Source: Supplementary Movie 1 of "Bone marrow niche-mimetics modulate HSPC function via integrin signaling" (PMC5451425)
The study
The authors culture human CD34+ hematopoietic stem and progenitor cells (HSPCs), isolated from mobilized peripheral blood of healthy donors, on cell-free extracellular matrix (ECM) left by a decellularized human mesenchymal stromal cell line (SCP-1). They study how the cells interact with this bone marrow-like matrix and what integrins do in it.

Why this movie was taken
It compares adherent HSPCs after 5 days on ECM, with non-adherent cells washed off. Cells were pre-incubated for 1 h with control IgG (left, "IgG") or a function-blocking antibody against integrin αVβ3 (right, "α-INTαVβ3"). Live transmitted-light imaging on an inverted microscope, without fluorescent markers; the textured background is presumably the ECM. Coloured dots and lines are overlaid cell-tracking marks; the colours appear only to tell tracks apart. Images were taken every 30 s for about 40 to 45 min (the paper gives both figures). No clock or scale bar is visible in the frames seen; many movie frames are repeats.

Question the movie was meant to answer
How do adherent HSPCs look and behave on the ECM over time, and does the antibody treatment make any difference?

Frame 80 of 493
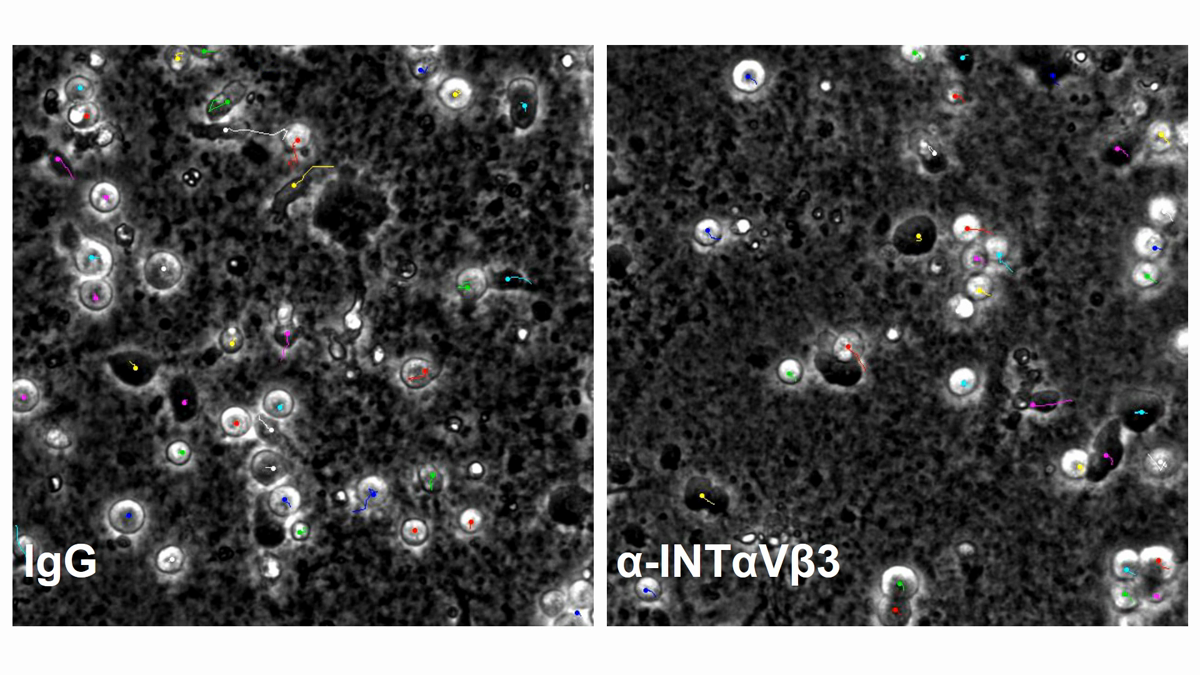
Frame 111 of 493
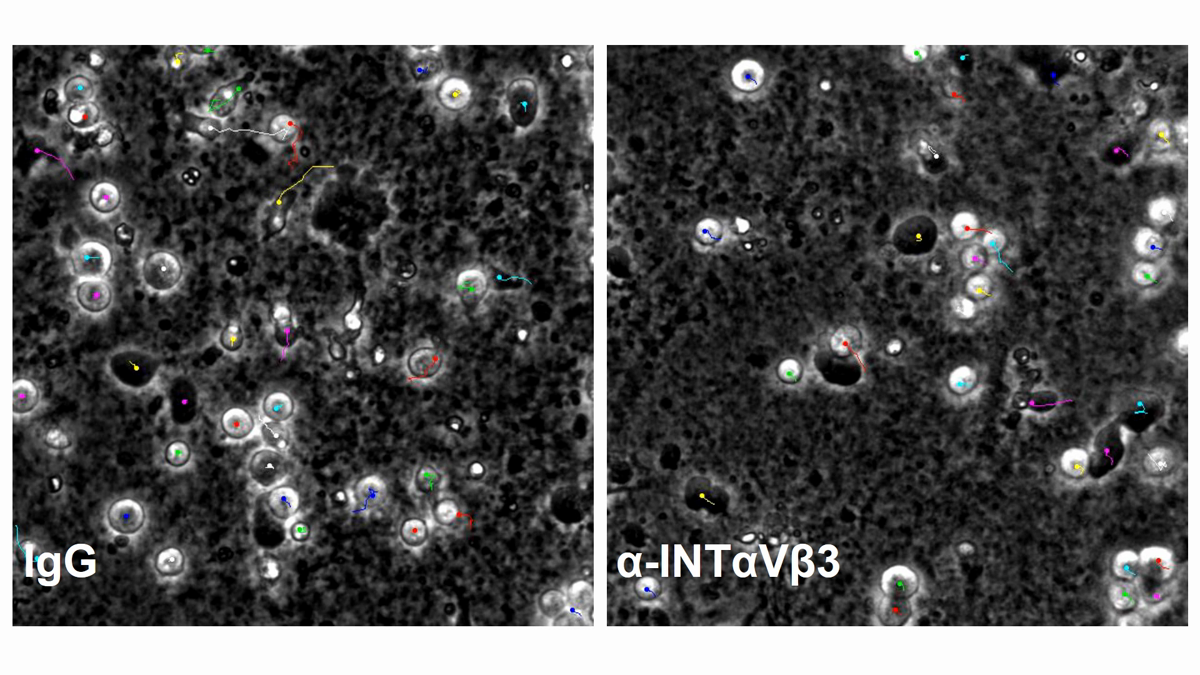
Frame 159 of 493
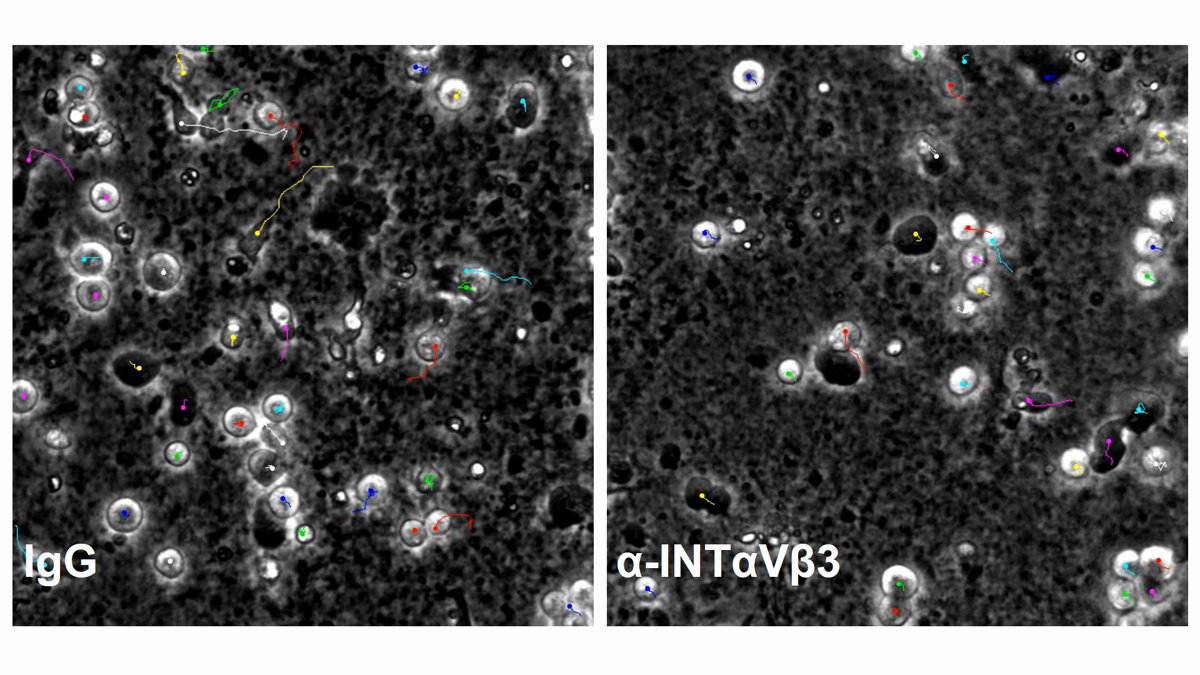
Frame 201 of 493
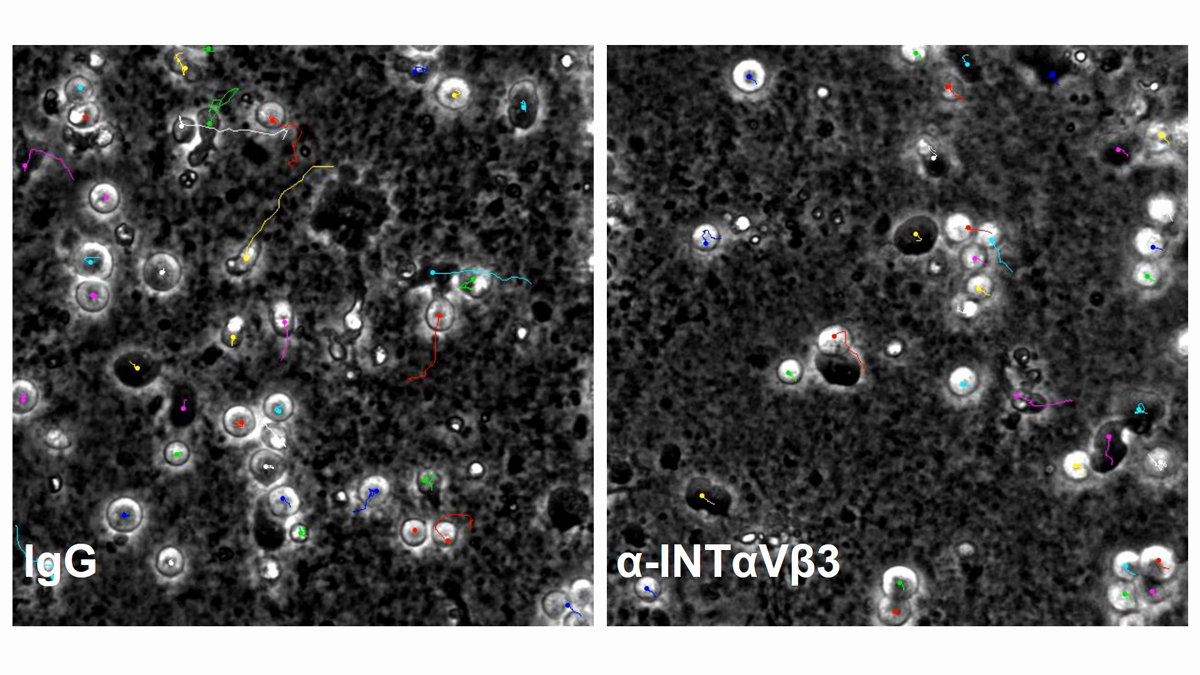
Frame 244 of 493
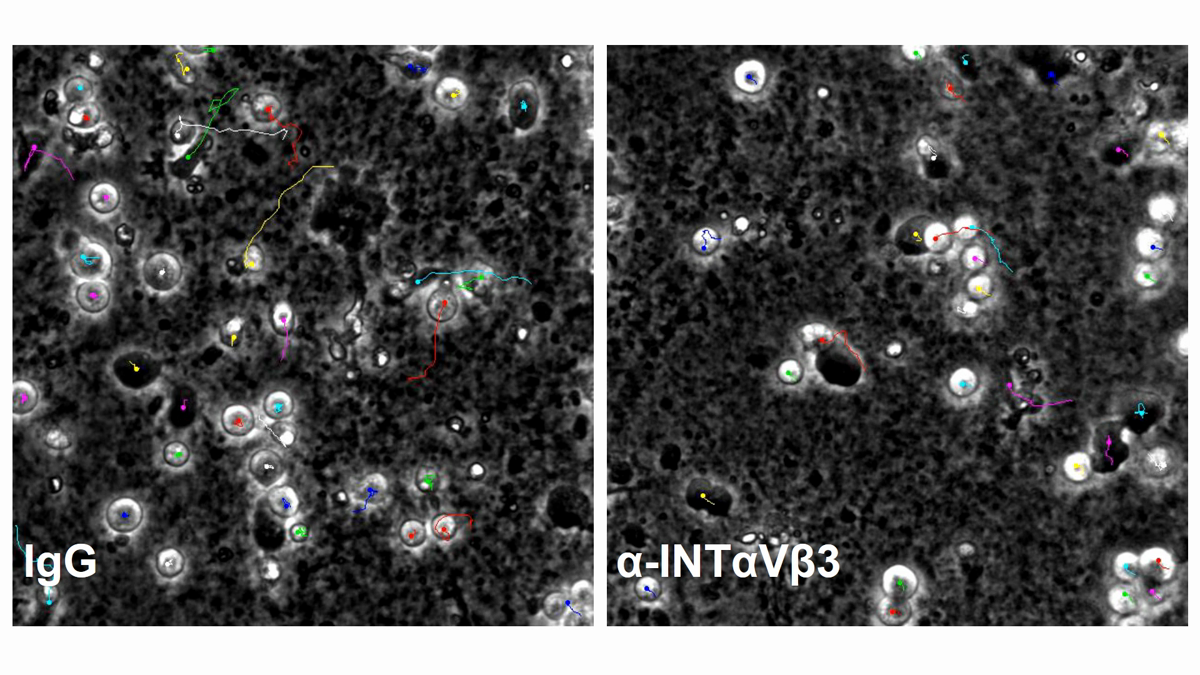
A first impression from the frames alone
A crawling HSPC seems to pass under an anchored HSPC, with an identity exchange not excluded. Seen: the dark cell reaches the round cell's flank (111-139), the round cell's clean outline breaks up as a ragged dark front appears on its far side (153-181), and a refractile cell is present again at about the same spot (195-201). Inference: the migrant wedges between the cell and the matrix, and the neighbour keeps enough anchorage to stay. The less obvious alternative is a hand-over: the arriving cell rounds up in place while the resident flattens and leaves, and the tracks swap identity at the overlap. Either event would be notable, because no stromal layer is present to migrate beneath.

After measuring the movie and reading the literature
Crawling blood stem cell may cross a neighbour
In one encounter, a flat crawling human blood stem/progenitor cell meets a round neighbour, a flat cell front emerges on the far side and a round cell stays behind; the crawler may have squeezed beneath its neighbour, but the movie cannot rule out that the two cells swapped roles.

Does a crawling blood progenitor slip under a rounded neighbour when there is no stromal layer to crawl beneath? The tests that would decide, two colours and height, cannot be run on this movie, and two substitutes did not settle it. What follows rests on one event, in one of five encounters examined.

The encounter is real. The movie holds about 81 images at 30 s, with drift under half a pixel. A flat dark cell reaches the right flank of a round bright cell near frame 113. Its dark area drains from the right until only background remains at 141, while a dark front appears on the left, first visible near 131 and extending 37 px by 179. Both parts are visible at 131-137, when the resident still looks round. The resident's left interior falls to about a third of its brightness and later recovers. A round cell remains, shifted about a quarter of a diameter towards the arrival side, with a new bright centre.

One reading is a single stretched migrant crossing the resident's footprint. If so, below is likelier than above, because the migrant is flat and dark on both sides, whereas round cells overlapping flat ones elsewhere keep their whole outline. I put this at about 45%.

The alternative is a hand-over, in which the resident flattens and leaves and the newcomer rounds up in its place. Several measurements favour it. The resident had put out its own left foot of 390-430 px before contact. The later front grades smoothly into the resident, with no gap or bright rim, so I withdraw my description of it as separate. The lower-right rim still matches frame 125 at 143 (0.90) but only 0.63-0.64 by 173-179. The paper documents round-to-flat switching within 25 min. Against it, the rim changes gradually from image to image and no second round body forms. I give it 35%, passage around the upper edge 15%, over the top 5%. Track marks hide part of the critical zone.

No other movie exists, and no second crossing was found, though the overview sampled only ten time points. The event lies in the IgG field and says nothing about αVβ3. All six figures and Fig S4 were opened: the paper shows contact formation, contact loss and shape switching, but no crossing. Crawling beneath endothelium is well described for T cells and neutrophils. What would be new is passage beneath a rounded cell of the same kind on bare matrix; nine searches of open abstracts found none. Two-colour labelling with interference reflection or z-stacks would decide.

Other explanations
Hand-over with track swap (about 35%). For: the resident can put out dark feet unaided; the left front is continuous in brightness with it; its left half darkens progressively; a new bright centre grows in the right half and the round body ends 7-8 px towards the arrival side; rim likeness to the original falls to 0.63-0.64 by 173-179; the paper shows round/flat switching within 25 min (Fig 5b). Against: no second round body is seen forming at the right flank; the rim changes only gradually between images (0.87 or more); the newcomer would have to round up within the resident's outline.
Passage around the upper side (about 15%). For: pale band and thin line along the upper rim, and two of the other encounters do pass alongside. Against: that corridor is only about 4 px thick and never as dark as the cell body (mean 99-127 at frames 107-191).
Over the top (about 5%). Against: dark and flat on both sides; cannot be excluded without z data.
Imaging artefact: rejected; drift is below 0.5 px and the change spans more than 10 real images.

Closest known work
Nearest: PMC5810271 (opened, passages): T cells crawl flattened beneath endothelium, shown by interference reflection microscopy. Same: an amoeboid blood cell between another cell and its substrate. Differs: a spread monolayer of another cell type, entered by transmigration.
PMC8167051 (opened, passages): neutrophils under endothelium, deforming around focal adhesions. Same difference.
PMC4620509 (opened, passages): human HSPCs on mesenchymal feeders, same round and polarised shapes, moving on the feeder surface; no HSPC-under-HSPC passage in what was read.
PMC3995717 (opened, passages): leukaemic lymphocytes switch between round and irregular shapes and make transient same-kind contacts without feeders; no passage beneath in what was read.
Left as new, if real: passage beneath a rounded cell of the same kind on cell-free matrix. Nine searches of open titles and abstracts found no such report.

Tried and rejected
Radial rim fit: too noisy.
Rim correlation as proof of one continuous resident: holds to about frame 143-149 only, and had drifted before contact too, so it does not discriminate.
Gap between front and resident: no separate gap or bright rim; counts against my first reading.
Dark-area conservation as identity test: spoiled by box limits and the resident's own left foot.
Kymograph: front leaves on the left from about 10 min and the bright body shifts right, but identity is not shown.
Filling in the overlay: puts non-data in the critical zone.
Search for a second crossing: none in the crops or the overview.

